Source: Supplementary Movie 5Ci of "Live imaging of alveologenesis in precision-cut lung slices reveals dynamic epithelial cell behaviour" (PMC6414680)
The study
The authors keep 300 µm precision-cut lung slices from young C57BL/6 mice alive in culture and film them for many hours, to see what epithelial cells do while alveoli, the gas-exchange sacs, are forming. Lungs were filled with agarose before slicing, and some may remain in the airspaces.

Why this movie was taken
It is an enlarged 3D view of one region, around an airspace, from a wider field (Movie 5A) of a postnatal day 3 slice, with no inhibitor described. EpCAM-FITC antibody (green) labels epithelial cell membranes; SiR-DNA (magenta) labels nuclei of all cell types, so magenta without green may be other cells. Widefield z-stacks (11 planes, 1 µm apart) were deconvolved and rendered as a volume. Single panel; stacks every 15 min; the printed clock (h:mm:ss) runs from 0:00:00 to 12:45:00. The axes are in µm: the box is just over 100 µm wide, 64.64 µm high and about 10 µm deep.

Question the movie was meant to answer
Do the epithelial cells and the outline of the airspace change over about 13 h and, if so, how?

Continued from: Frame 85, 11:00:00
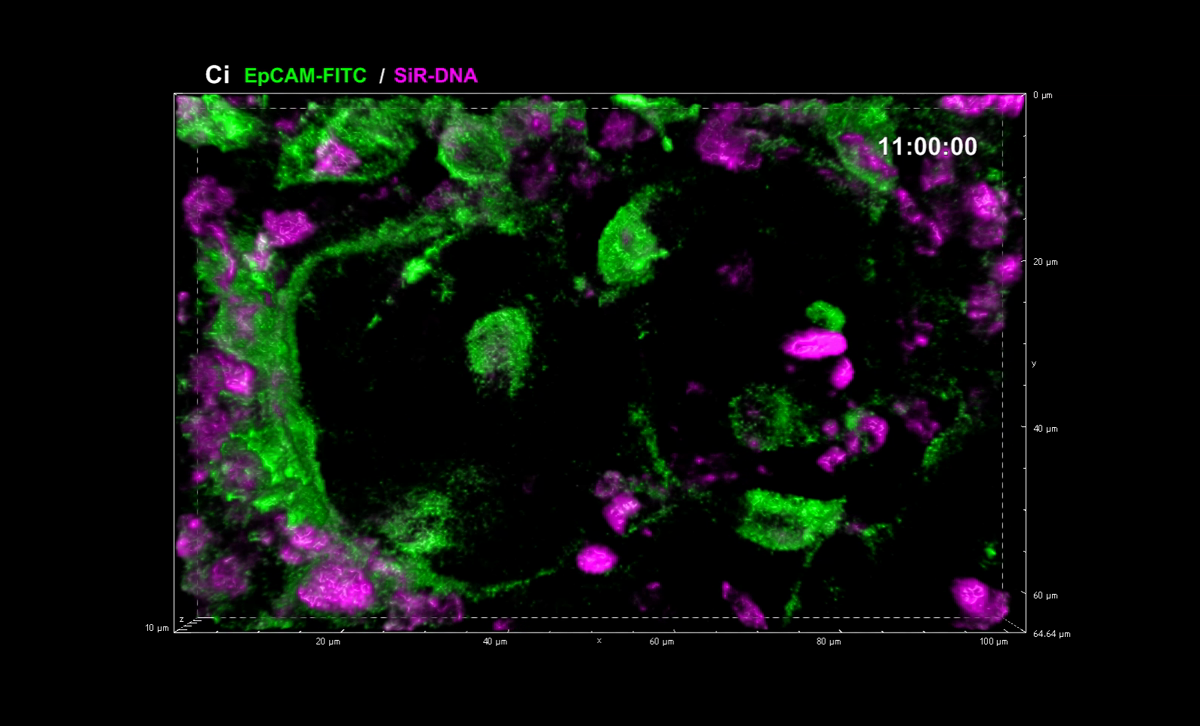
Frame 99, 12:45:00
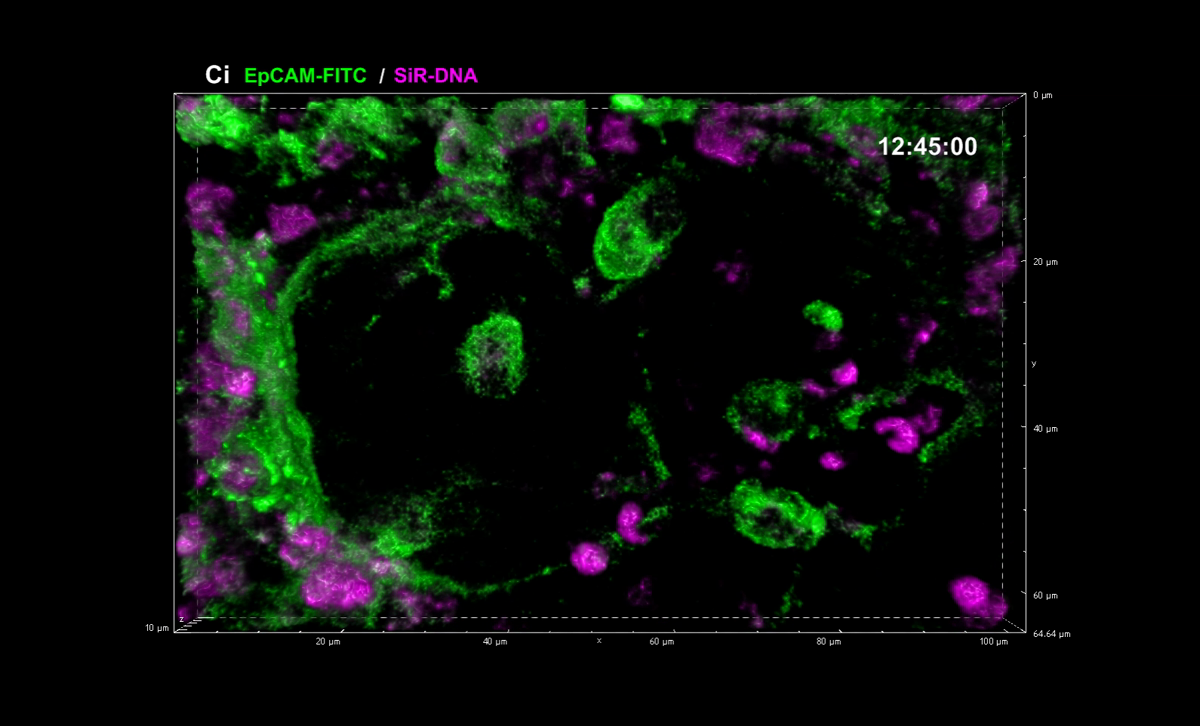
The sac ends the movie with its outer outline intact and an incomplete thin partition across it. The ridge rising from the floor is still about 9 to 10 µm tall at 12:45, nearly 10 h after it formed or entered view, and sparse EpCAM beads continue its line toward the oval cell, but the earlier near-continuous join is not sustained. The ridge is therefore a lasting structure, possibly a thin septum, while its completion is unproven.

Cells at and beyond the sparse wall keep changing. The rod-shaped nucleus dims from 11:30 and has almost gone by 12:30 without separating into two, so these frames do not support my metaphase suggestion; departure from the slab or nuclear breakdown remains possible. Nearer the sparse wall, another nucleus alternates between compact and curved, then shifts about 2 µm outward by 12:45, probably a motile leukocyte. A thin EpCAM arc now surrounds it on the lumen and upper sides, perhaps epithelium lining a neighbouring small space.

The oval epithelial cell's projection opens into a curved rim around a dark, nucleus-sized area, which weakens my idea of spreading along an attachment. The box-like cell rounds gradually and still has its slender process away from the lumen, while its former partner remains a faint, broken membrane ring. Local remodelling is likely, but depth drift prevents proof. This epithelium is restless at the cell scale, without clear division.

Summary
This postnatal day 3 sac is lined by thin, probably type I, epithelium interspersed with compact EpCAM-positive cells that may be type II, backed by a nucleus-rich wall. Its outer outline held for 12:45, but a thin EpCAM-positive projection appeared in the lumen. Absent at the start, it rose from the floor beside the cell pair between 1:45 and 2:45, reached about 9 µm and persisted to the end. From 8:15 a second thin strand appeared beneath the oval cell in line with it, and from 10:00 to 10:45 the two nearly joined into a beaded partition about 20 µm long, which then partly faded. Meanwhile individual cells changed contour. The smaller cell of the marginal pair became three-cornered, nearly vanished around 5:00 and returned as a patchy ring. Its larger partner gained an outer arm by 3:30, reduced it to a stub by 5:45 and later rounded, keeping a slender process away from the lumen, with interruptions, throughout. The elongated cell in the airspace was compact by 7:15, gained a projection by 9:00 and ended with a curved rim. Nuclear signals often changed alongside EpCAM contours, so slow depth drift probably accounts for many changes and local cortical remodelling for some.

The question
Yes at the cell scale, and perhaps for the airspace. The outer border hardly changes: the thick-wall edge moves by about 1 µm after the first hour, and most cell centres move about 2 µm, in line with the mean net epithelial movement of 2.5 µm over 13 h reported in similar slices [PMC7658195]. The main candidate for altered airspace shape is the near-complete partition (compare 1:00, 2:45, 8:30, 10:30 and 12:45), which would turn one space into two. It fits septation, but the lower tip gains only 1 to 2 µm after 2:45, and the upper strand appears along its length rather than extending steadily. Deeper imaging of lung slices found no ingrowing, subdividing septa and suggested that shallow sections can mimic them [PMC11949025]. A 10 µm slab cannot decide between growth and an existing sheet drifting into view, and agarose might restrain the wall. The larger cell's arm, seen from 3:30 and shortening from 4:45, is the best candidate for extension and retraction of a single cell.

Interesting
First, the partition. I am confident that two thin EpCAM strands nearly join from 10:00 to 10:45, and only moderately confident that they form a new septum. Deeper, drift-corrected stacks with a genetic membrane reporter, type I and type II markers and a PDGFRα fibroblast reporter would show whether the sheet extends and whether it has a mesenchymal core.

Second, EpCAM-poor nuclei near the sparse wall brighten and change shape from about 9:15, one becoming strongly curved by 12:45. I am moderately confident that they are motile cells, less so that they are leukocytes. CD45, Ly6G and macrophage reporters with faster imaging would test this. A small EpCAM-positive body beside them is faint from about 6:00 and larger from 10:00; it could be a shed fragment, an apoptotic body or the tip of a cell outside the slab, which annexin V or caspase reporters would help to tell.

Third, the thick wall shifts from nucleus-dominated at 0:00 to a broad EpCAM band by 9:15, mainly because nuclear signal falls to about a third by 8:00. Nuclear signal also falls by nearly half across the wider field over the movie, so dye loss or focus drift is the likeliest cause, and my confidence in epithelial thickening or loss of mesenchymal cells is low. Genetic nuclear reporters would separate these.

